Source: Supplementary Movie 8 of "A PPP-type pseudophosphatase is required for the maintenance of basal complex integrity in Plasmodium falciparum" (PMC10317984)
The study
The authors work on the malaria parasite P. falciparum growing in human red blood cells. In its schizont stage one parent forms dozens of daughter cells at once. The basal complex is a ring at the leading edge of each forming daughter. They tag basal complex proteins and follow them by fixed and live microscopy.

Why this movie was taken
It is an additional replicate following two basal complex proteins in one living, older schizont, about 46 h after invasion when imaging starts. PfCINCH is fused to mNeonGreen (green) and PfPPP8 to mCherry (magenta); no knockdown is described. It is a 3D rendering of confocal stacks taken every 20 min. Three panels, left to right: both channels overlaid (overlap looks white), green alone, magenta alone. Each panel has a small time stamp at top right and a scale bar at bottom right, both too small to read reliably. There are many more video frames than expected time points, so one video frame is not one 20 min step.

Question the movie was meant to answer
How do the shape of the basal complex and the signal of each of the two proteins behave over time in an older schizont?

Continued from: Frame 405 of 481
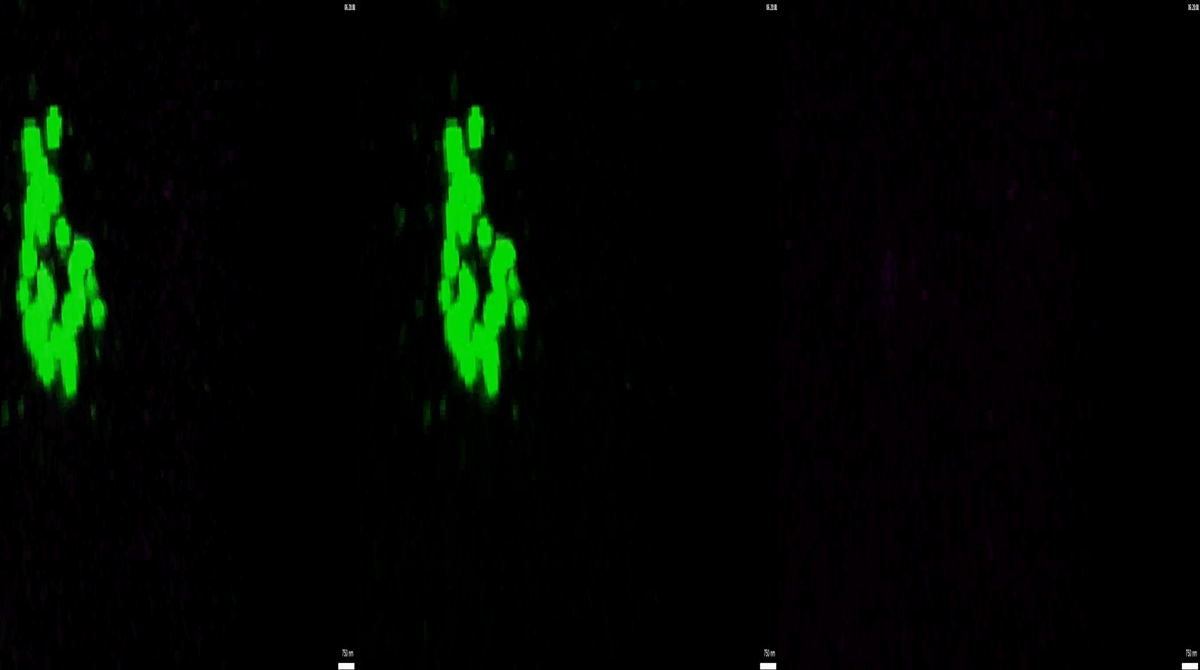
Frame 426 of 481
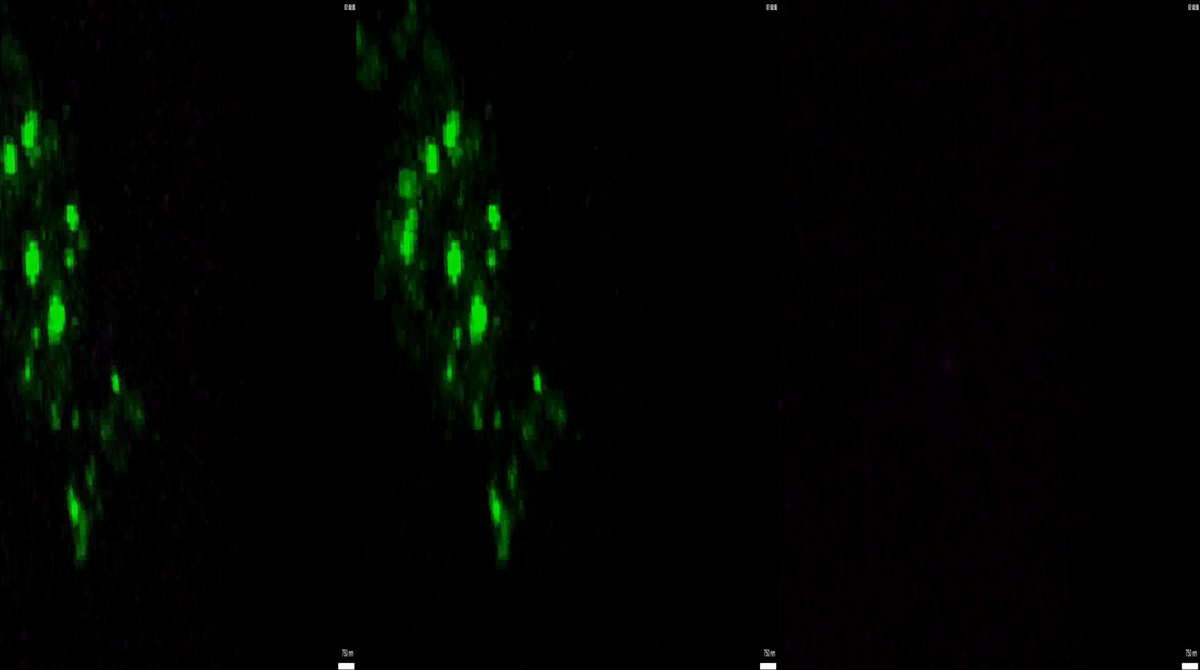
The daughters probably egress from the host cell in this interval. In one abrupt step, probably a new time point, the packed PfCINCH array scatters into about a dozen bright, separate bodies and many dimmer ones over a much larger area. After a nearly still stretch, a second step spreads them again, with a small group now well below the rest and others at the edge of view. Each bright body shows no opening and fits one narrowed basal complex carried by its own merozoite, which supports the earlier reading of the compact bodies as discrete rings. No membrane is labelled, so rupture is inferred, and a collapsing schizont could also scatter them.

Fewer bright PfCINCH bodies remain after the second step. Merozoites leaving the volume, or PfCINCH loss or bleaching, could explain that. The new dim haze could be merozoites moving during the stack, or PfCINCH released from rings. PfPPP8 stays at background, so scattering did not reveal a hidden pool.

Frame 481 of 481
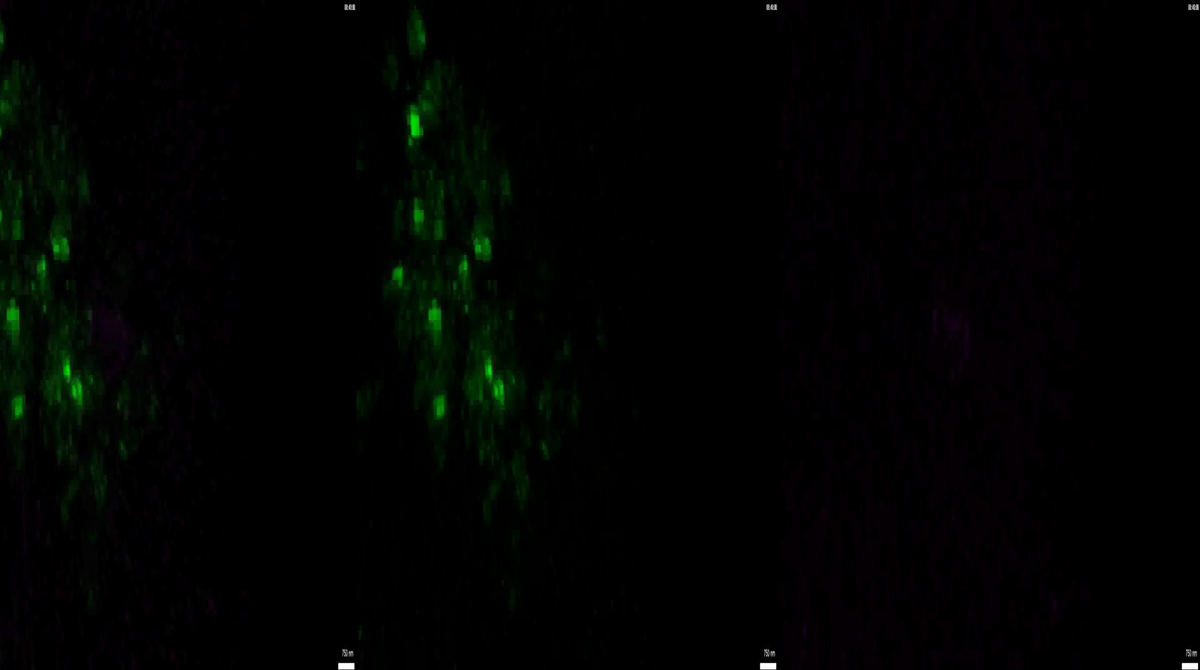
The scattered daughters stay in a loose cloud while PfCINCH fades from their basal complexes. After a still start, the bodies change layout in five abrupt steps, one per 20 min time point, from 7 h to 8 h 40 min, but single bodies cannot be matched across steps. Merozoites drifting or jostling near the spent host cell would do this. The low group rejoins the rest and the cloud does not keep spreading, so I would soften my earlier egress reading: release without wide dispersal and a collapsing schizont both remain possible.

PfCINCH bodies become smaller, dimmer and fewer, while the dim haze persists. The area of clear PfCINCH signal nearly halves at the first step and then declines much more slowly. Bleaching alone should take a similar fraction each time, so breakdown of basal complexes once division is over is a better fit, although movement during each stack, and merozoites leaving the volume, could contribute.

PfPPP8 does not return to these bodies. Its channel holds a faint compact patch at one place within or beside the cloud for much of the interval, clearest over the last two time points. It does not follow the PfCINCH bodies, so it is probably autofluorescence from the residual body, whose haemozoin the daughters leave behind, rather than PfPPP8. Overall, PfPPP8 signal disappeared while the rings were still clustered, and PfCINCH persisted until after they scattered.

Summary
Each forming merozoite carries a basal complex at its growing edge. In other schizonts this ring widens until about 46 h after invasion, then contracts to the basal end in the final hours (PMC11175456). The 481 video frames hold 27 time points, 20 min apart, each entered by an abrupt step, so the movie spans 8 h 40 min. Up to 2 h 40 min (frames 1 to 166), the daughters' rings were mostly open and carried both PfCINCH and PfPPP8, while their arrangement shifted. From 3 h (frame 167) the array became compact and its openings closed; by 5 h (frame 309) its projected area had fallen by about half, as expected of contraction. PfPPP8 held steady until 3 h, then fell ever more steeply and was almost gone at 4 h 20 min (frame 272), whereas PfCINCH stayed bright. From about 5 h 40 min to 6 h 20 min (frames 339 to 405), PfCINCH resolved into compact bodies, probably narrowed rings of individual daughters. By 6 h 40 min (frame 406) these bodies had scattered, which fits egress, although schizont collapse remains possible. PfCINCH then faded over the last two hours.

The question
The movie answers it partly. The order of signal loss is clear: PfPPP8 disappears while the rings are still clustered (3 h 20 min to 4 h 20 min), more than two hours before PfCINCH bodies scatter, and PfCINCH fades only after that. The same order appears in a companion recording with the fluorophores swapped (Movie 10), and in Movie 7 an older schizont loses PfPPP8 while a younger one in the same field gains it. Together with the steepening loss, this makes mCherry bleaching an unlikely main cause; whether PfPPP8 is released or degraded remains unknown. Shape is less certain. Open rings (frames 1, 111) give way to a compact array (251) and then to bodies without visible openings (377 to 481), consistent with contraction. Rotation, poor axial resolution and PfCINCH saturation prevent measurement of any single ring.

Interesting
1. PfCINCH becomes denser before and during the PfPPP8 loss (frames 111 to 251): more of the array reaches the display ceiling while its area shrinks and its displayed total changes little until the last step. Contraction could concentrate PfCINCH, or more could be recruited; saturation hides how much. Confidence is moderate. Unsaturated, summed intensity per ring would separate concentration from recruitment.

2. PfPPP8 leaves without visibly gathering elsewhere. Two other basal complex proteins, PfMyoJ and PfSLACR, collect in what is probably the residual body when they leave, between completed contraction and egress (PMC11175456). PfPPP8 here goes earlier, so it may be degraded or dispersed instead. Confidence is low, because a dilute pool would be invisible. Whole-cell PfPPP8 levels over the same hours, with and without a proteasome inhibitor, would test this.

3. The outermost ring has weak PfPPP8 from about frame 72, well before the general loss. Daughters may mature asynchronously within one schizont, but depth or orientation could explain it. Confidence is low. Tracking PfPPP8/PfCINCH ratio and diameter in many rings with isotropic imaging would test this.

4. Faint PfCINCH specks gather around the array 20 to 40 min before it scatters (frames 354 to 405), and dim haze surrounds the bright bodies afterwards. PfCINCH could be shed as basal complexes disassemble, or these could be weakly labelled or moving merozoites. Confidence is low. A membrane marker with faster imaging, and an egress inhibitor, would test whether shedding and fading depend on egress.

